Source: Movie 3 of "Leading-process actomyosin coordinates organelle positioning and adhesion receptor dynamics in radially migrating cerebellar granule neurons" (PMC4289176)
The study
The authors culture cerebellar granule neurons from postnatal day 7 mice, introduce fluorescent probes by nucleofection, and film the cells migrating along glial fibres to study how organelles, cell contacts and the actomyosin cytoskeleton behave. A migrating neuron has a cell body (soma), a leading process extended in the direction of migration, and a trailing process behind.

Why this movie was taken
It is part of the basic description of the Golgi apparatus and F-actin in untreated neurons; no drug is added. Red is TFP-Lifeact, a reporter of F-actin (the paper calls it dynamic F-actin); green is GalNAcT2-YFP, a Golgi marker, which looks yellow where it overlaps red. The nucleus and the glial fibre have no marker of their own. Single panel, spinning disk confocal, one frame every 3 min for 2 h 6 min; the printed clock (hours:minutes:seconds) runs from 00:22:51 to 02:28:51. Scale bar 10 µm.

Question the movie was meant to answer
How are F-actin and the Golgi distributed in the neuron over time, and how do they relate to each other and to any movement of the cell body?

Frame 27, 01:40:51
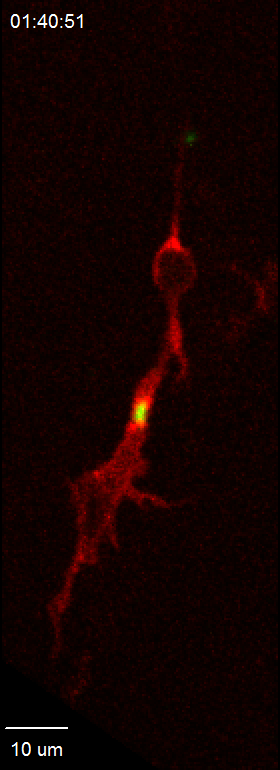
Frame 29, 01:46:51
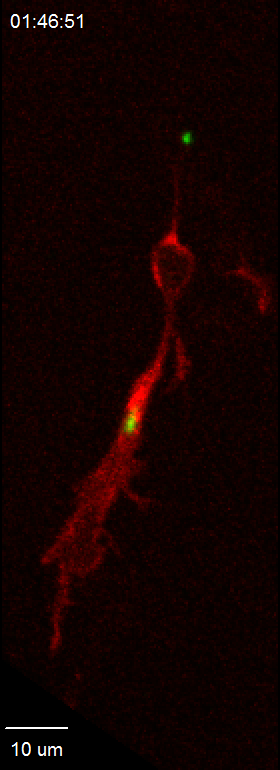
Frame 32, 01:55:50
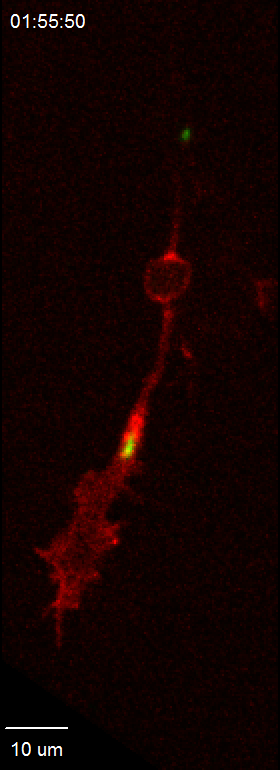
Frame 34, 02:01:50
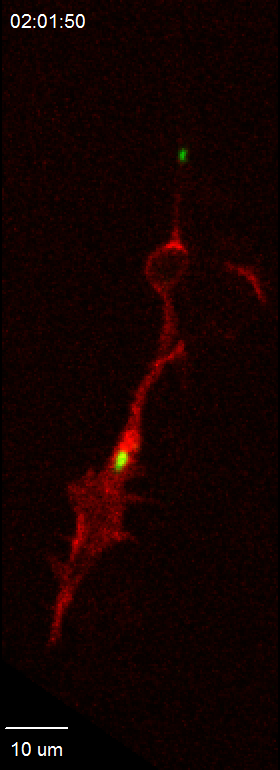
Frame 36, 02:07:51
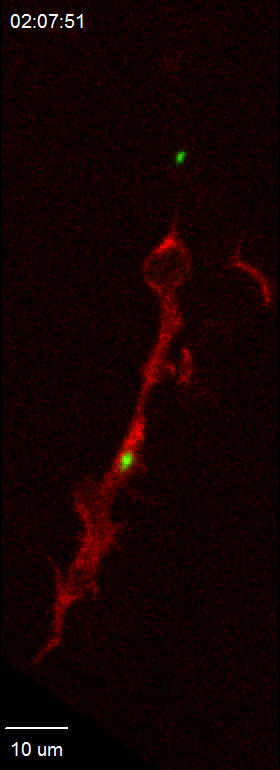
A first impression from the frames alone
The long trailing process shortens or empties of F-actin before the fast somal run, a possible release gate. Seen: early on (about frames 5-14) the Lifeact-labelled trailing process is long and runs toward or out of the field. From about frame 22 its visible end draws progressively closer to the soma. By frames 33-37 only a stub of roughly 10 µm remains, while the soma is stalled or slipping back. The fast somal run begins only afterwards (frames 37-43). The notes describe trailing-process thinning at the very end but not this earlier shortening. Inference: front actin condensations at frames 29 and 34 produced no somal step, so the missing condition could be loss of a rear tether rather than more pulling in front. Alternatives: the distal part may have left focus, bleached, or lost actin while its membrane remained. General bleaching is less likely because the leading process stays bright.

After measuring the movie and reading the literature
Neuron's fading tail is not a release gate
In one migrating neuron the bright part of the tail behind the cell body fades before a fast forward run, but a faint strand stays along its old track and other cells advance with long tails, so the movie does not show the tail letting go.

What cannot be tested comes first. This cell has no membrane marker and no z-stack was available, so actin loss and loss of focus in the tail cannot be separated.

A granule neuron crawling along glia leaves a thin process behind. The first reader saw this tail shrink to a stub while the cell body stalled, then saw the body run, and proposed that losing a rear tether opens a gate.

The fade is real in one cell. Tail signal falls about tenfold while background is stable and leading-process signal rises. But it begins at the far end by frames 11-15, not frame 22. Averaged frames show a faint strand on the old track in 40 of 40 position-by-time bins of frames 28-43, so a short stub is not what is left. It could still belong to a neighbour.

Cause is mixed. Compared with early tails dimmed to the same signal, the late strand is broader in 8 of 12 tests, as defocus predicts, but not in 4, including the far end in frames 28-35. The authors' volumetric kymograph also shows the rear signal receding, which speaks against a simple one-plane focus loss. Low or redistributed F-actin in an attached tail probably contributes.

The gate idea does not survive comparison. The only faded-tail run is 1 of 1 in this movie, and it was the fastest. Yet the same soma had moved 7.9 µm in frames 13-19 with a long tail, though more slowly and as distal dimming began. In 5 of 5 other movies the soma advances with a tail visible to the field edge by eye, and 0 of 5 show prior shortening. Two of those label membrane adhesion proteins. In Movie 2 the soma jumps about 12 µm in one interval; the tail was measurable before the jump, but my automatic test mostly failed just after it. Tail signal does not predict the next step in this cell, with little power. The 2.7 µm slip back in frames 32-35 is easier to explain if the rear still pulls, an inference.

The nearest known paper is the source itself. Figure 1F plots the fade without comment, and the text says rear adhesion disassembly is not tightly linked to somal advance. Later work found no significant trailing-process fluctuation of drebrin, as earlier for F-actin. Easing of rear adhesion is an established general idea.

Seen: fading, residual strand, advances with long tails. Untested: cause of the fade and any force in the tail. Interest is low.

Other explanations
1. Pure F-actin loss or thinning in an attached tail: for, narrow but dim profiles in 4 of 12 tests and the volumetric kymograph; against, broadening in 8 of 12. About 25%.
2. Pure loss of focus: for, the broadening and return of signal; against, the narrow profiles and the kymograph. About 12%.
3. True shortening or release that permits the run: for, timing, 1 of 1 run; against, residual strand, earlier step with a long tail, 0 of 5 other movies, and a 2.7 µm slip back during the stub stage, easier to explain with rear tension present (inference). About 5%.
4. Bleaching or display change: against, stable background and rising leading-process signal. About 1%.
5. The residual strand belongs to another cell: not testable without 3D data; it lies on the old track. About 15%, and if true, the evidence against rival 3 from the strand is lost though the evidence from other movies stands.

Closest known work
Nearest: PMC4289176 (source, opened): same cell and fade plotted in Fig 1F; states that rear adhesion disassembly is not tightly linked to advance. What is left as new: only the description of the uncommented fade and its residual strand, in one cell.
PMC7490296 (review, opened): the release idea in general form; reduced rear adhesion helps translocation, and moving granule cells detach soma first when pulled (Jiang 2015, cited there, not opened). Concerns soma adhesion, not tail length.
PMC3062553 (opened): dynamin block in SVZ neurons impairs migration and leaves more trailing processes; other cell type.
PMC11790904 (opened): leading-process tension triggers rear actomyosin in olfactory interneurons; a front trigger.
PMC5331215 (opened): drebrin in granule neurons shows no significant fluctuation in the trailing process, 'much as we previously observed for f-actin'; this runs against a cyclic actin change in the tail.

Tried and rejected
Threshold tail length jumps between frames because the tail is near noise, and it gave 12-18 µm in frames 33-37, so I used averaged profiles with off-path controls. Automated soma tracking in Movie 2 drifted into the leading process and was replaced by hand-placed centres. The strand test in Movie 2 passed in 95-100% of rows before the jump (frames 17-21) but failed in frames 22-26 (0-13% of rows) and passed 80% in frame 27; crossing fibres may contaminate its null, so tail presence after the jump rests on eye only. Pure defocus was my first preference; the matched-width test and Figure 1F reduced it to a mixed cause.

